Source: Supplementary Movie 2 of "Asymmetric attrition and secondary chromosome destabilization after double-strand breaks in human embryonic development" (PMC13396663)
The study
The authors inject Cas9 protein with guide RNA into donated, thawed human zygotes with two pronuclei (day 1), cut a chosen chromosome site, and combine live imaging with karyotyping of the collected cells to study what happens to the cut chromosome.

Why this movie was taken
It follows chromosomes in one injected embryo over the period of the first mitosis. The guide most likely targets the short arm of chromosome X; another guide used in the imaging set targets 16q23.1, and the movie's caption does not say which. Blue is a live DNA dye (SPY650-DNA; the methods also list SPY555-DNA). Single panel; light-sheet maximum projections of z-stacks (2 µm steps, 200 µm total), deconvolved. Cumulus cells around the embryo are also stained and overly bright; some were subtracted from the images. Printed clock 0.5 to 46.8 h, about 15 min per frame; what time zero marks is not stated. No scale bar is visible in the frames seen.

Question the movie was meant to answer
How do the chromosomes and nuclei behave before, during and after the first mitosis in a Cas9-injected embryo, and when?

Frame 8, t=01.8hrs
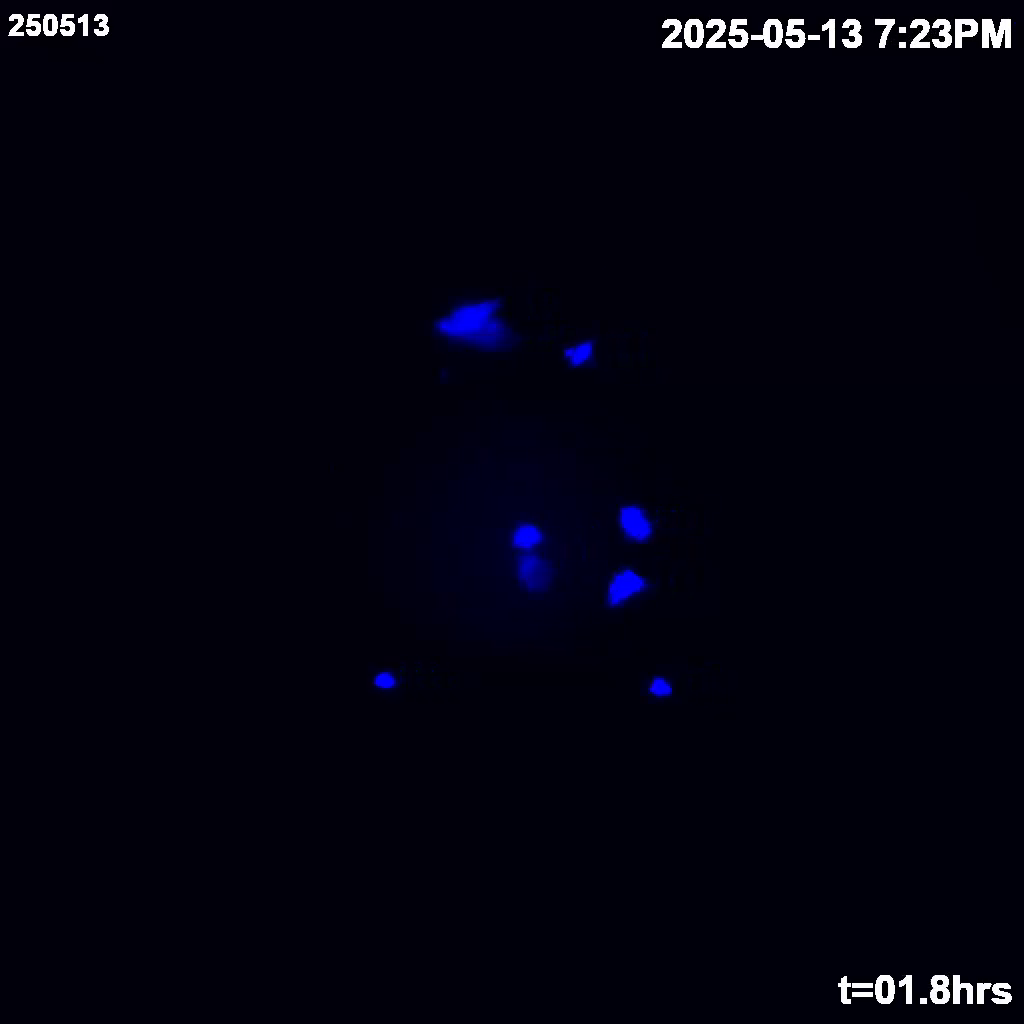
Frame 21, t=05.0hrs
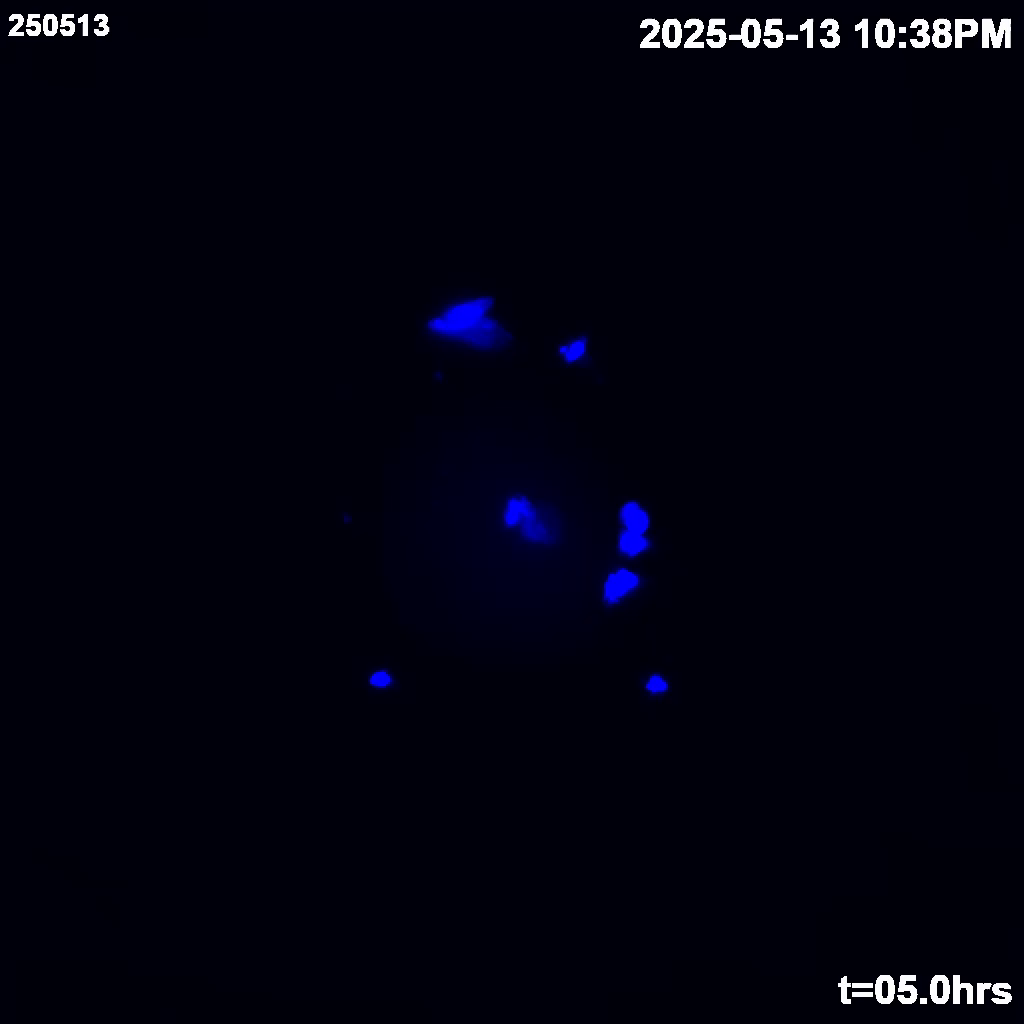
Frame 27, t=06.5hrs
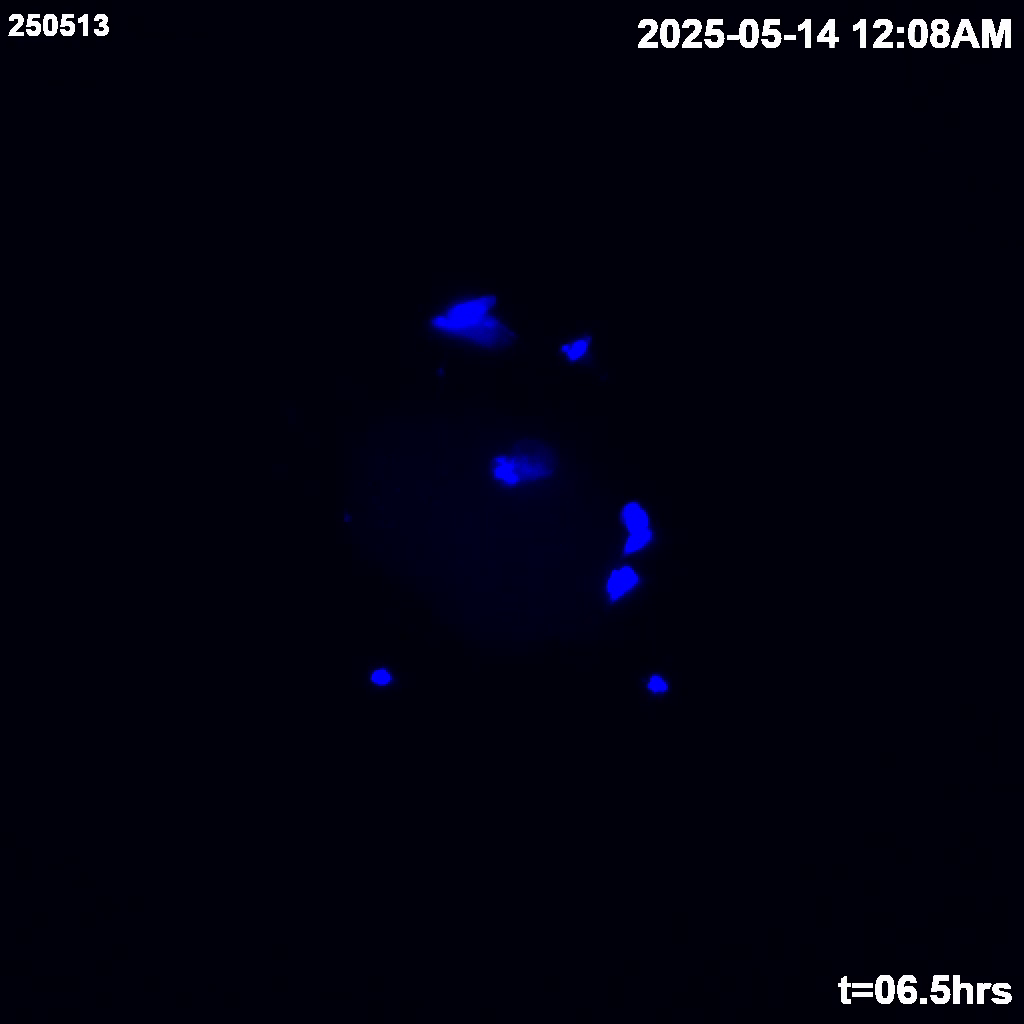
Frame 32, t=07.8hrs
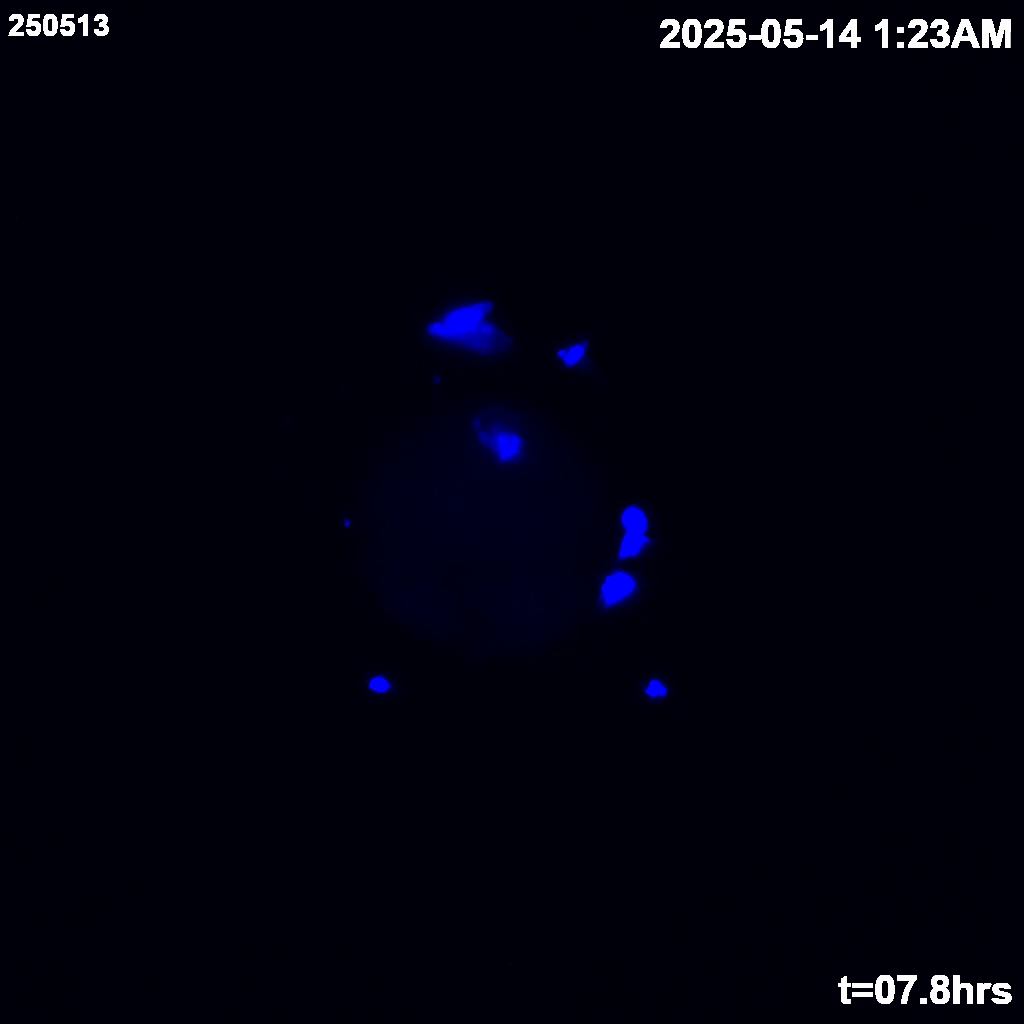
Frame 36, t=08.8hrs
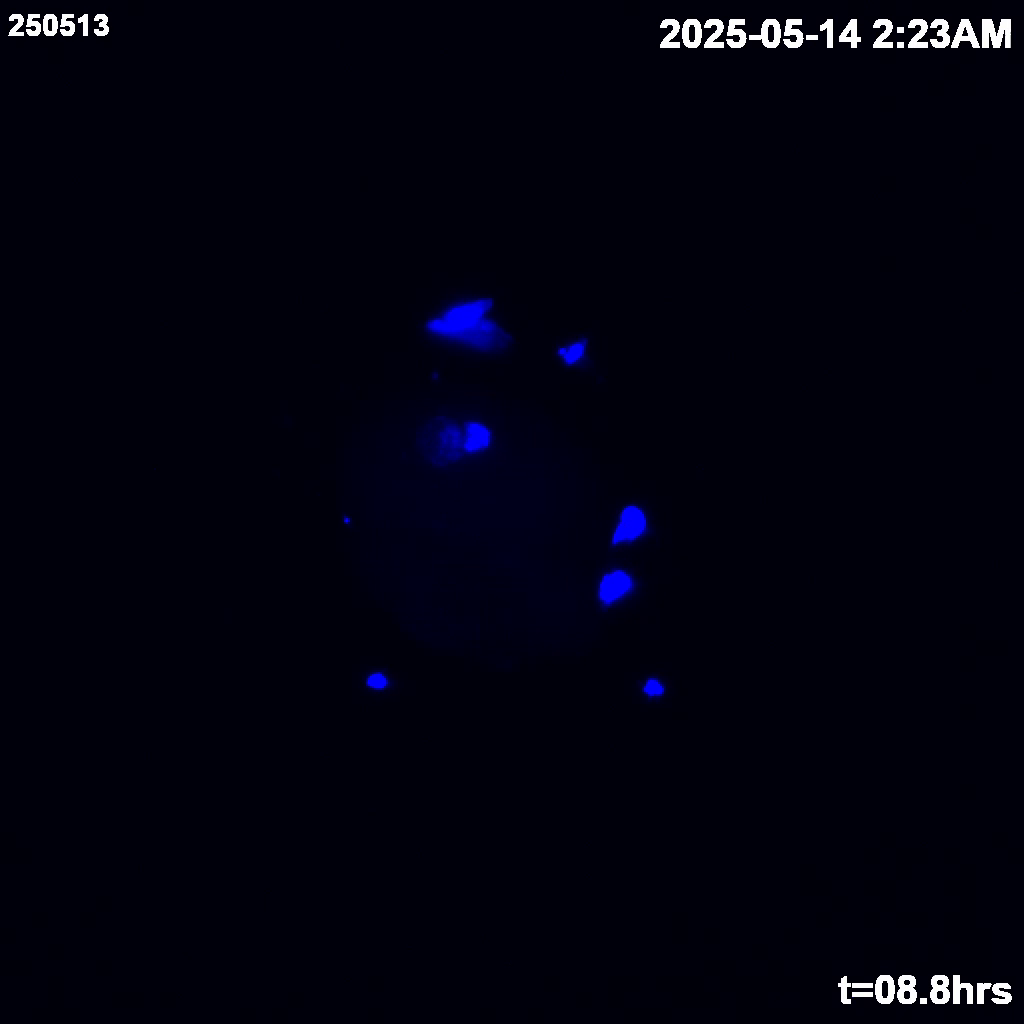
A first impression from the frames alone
Possible abortive M-phase: the compact pronucleus becomes lobed and then smooth again while the cell elongates and indents. Frames: the compact DNA body is smooth and rounded early on. It is bent or lobed by t=5.0, a cluster of small lobes at about t=5.8 to 7.0, and smooth and dense again by about t=8.2. Over the same window the zygote elongates, is indented near t=7.0 and partly rounds up, and no chromosomes separate. The notes treat the lobing and the shape change separately, but they overlap in time. The paper's uncut control enters first anaphase at t=7.2 on its own clock. Known: cortical contraction can follow cytoplasmic Cdk1 activity even when nuclei do not divide. Inference: the cytoplasm, and perhaps the advanced genome, may have begun a mitotic attempt that reversed while the diffuse genome was held back, leaving about 22 hours before the real anaphase. Chance overlap and a turning lobed body remain possible, and the two clocks may not share a zero.

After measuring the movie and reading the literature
Zygote deforms while one nucleus looks lobed
In one Cas9-injected human egg, about six hours into the movie, the cell stretches and its two nuclei swing round while one looks lobed and then more compact; nothing shows that a division had begun and been undone, and the nuclei may simply be out of step.

This is one zygote, and the tests that would settle its cell-cycle state (z-stacks, Cdk1, tubulin and membrane labels, uncut zygotes with visible outlines) cannot be run here. Within that limit, the two events the first reader noted are visible, but a mitosis that started and was undone is not supported.

The zygote is nearly round for five hours on the clock. Its aspect ratio then rises from about 1.15 to 1.51 at frame 27 and falls to 1.21 at frame 33. An indent is seen at frames 28-30, though outline solidity does not register it. Over the same time the bright core of the compact nucleus is most lobed: solidity is below 0.80 in 6 of the 17 frames 18-34, and elsewhere only when the body joins the metaphase plate. This depends on a high threshold; a lower one shows only a weak difference.

Neither change clearly reverses. The cell is elongated again by frame 39, and lobes without DNA signal remain. The compact nucleus was irregular before the window and is notched again after it. It looks more packed at frames 32-60, but its summed signal hardly changes, the diffuse nucleus brightens too at 32-36, and later core area returns toward early values. Better focus and saturation may explain part of this.

The nuclei were also turning. The bearing from compact to diffuse nucleus swings about 290 degrees between frames 19 and 42, with noise near frames 27-30, as the pair moves toward the edge. In a maximum projection, a turning irregular body against a neighbour will seem to change its lobes.

In the only other movie with a readable outline (1 of 1, Movie 5), the zygote also distorts at about 5-6 h, re-rounds, and divides hours later. Its nuclear shape is not steady at every threshold, and it is not a normal control. Mouse zygotes commonly distort in interphase (15 of 18). Distortion alone is therefore weak evidence for mitosis.

The paper already reports delayed division and out-of-step condensation in this embryo; Fig. 4 shows nothing from this window. What is left as new is a single coincidence of distortion, nuclear turning and apparent lobing, leading into lasting lobing.

My best reading, about 50%, is a non-mitotic deformation that turned the nuclear pair, with lobing largely a matter of view. A purely optical origin of the lobing is about 25%, a division-timed contraction with a waiting condensed genome about 15%, and a reversed M-phase about 10%. Cause, and any role of the DNA cut, are untested.

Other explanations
1. Abortive M-phase that reversed (first reader), about 10%. For: the two changes overlap, near the clock times at which the other 5 of 5 movies show first mitosis (about 6.5-10.5 h; clock zeros may differ; Movie 1 is the least clear). Against: no plate or separation, the diffuse nucleus persists, no clear reversal of the body or outline. No Cdk1 or tubulin label.
2. The cytoplasm contracted on a first-division schedule while the compact genome condensed and then waited, about 15%. For: timing, lasting lobing, apparent packing at frames 31-34. Against: packing is confounded by focus and clipping; in Movie 5 a milder distortion comes about 4-5 h before a normal-time division.
3. Lobing entirely an optical and display effect, with no chromatin change, about 25%. For: turning, contact, saturation, compression, brightening of both nuclei at 32-36. Against: internal structure at frames 29-31 is visible below saturation (a check picture), and the dip is confined to the window at level 230.

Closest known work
Nearest, PMC8713988 (opened): rounder-distorted-rounder shape sequences in mouse zygotes in interphase (15 of 18 CD1), around nuclear breakdown and in mitosis; sporadic in human zygotes with abnormal pronuclear number. Same: distortion without division. Left as new here: one two-pronuclear Cas9-injected human zygote in which the distortion coincides with nuclear turning and apparent lobing and leads into lasting lobing. PMC11199590 (opened): DNA and tubulin imaging of human first mitosis; the passages read show no such early deformation. PMC10875028 (opened): review on cell fragmentation and DNA loss; no dated pre-mitotic case in the passages read. PMC11549291 (abstract only): CHK1-mutant human zygotes arrest at the pronuclear stage with altered F-actin. PMC3576397 (abstract only): sperm DNA damage delays paternal replication in mouse, a possible but untested cause of out-of-step nuclei.

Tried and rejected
Full-resolution segmentation printed nothing; redone at half resolution and with a background-scaled threshold, which agree on elongation. Outline solidity failed to register the indent. Compact-body solidity at 180-200 separated the window weakly; only the >230 core did so clearly, so that threshold was chosen after seeing the weaker result. Focus could not be excluded: the diffuse nucleus brightens together with the compact one at frames 32-36. The Movie 1 outline could not be measured in the views tried. Searches for anucleate cortical cycling and pre-mitotic fragmentation gave no matching human case. An earlier draft called the later body 'denser than ever before' through to metaphase; a check does not support that for frames 61-107, and the claim was withdrawn.

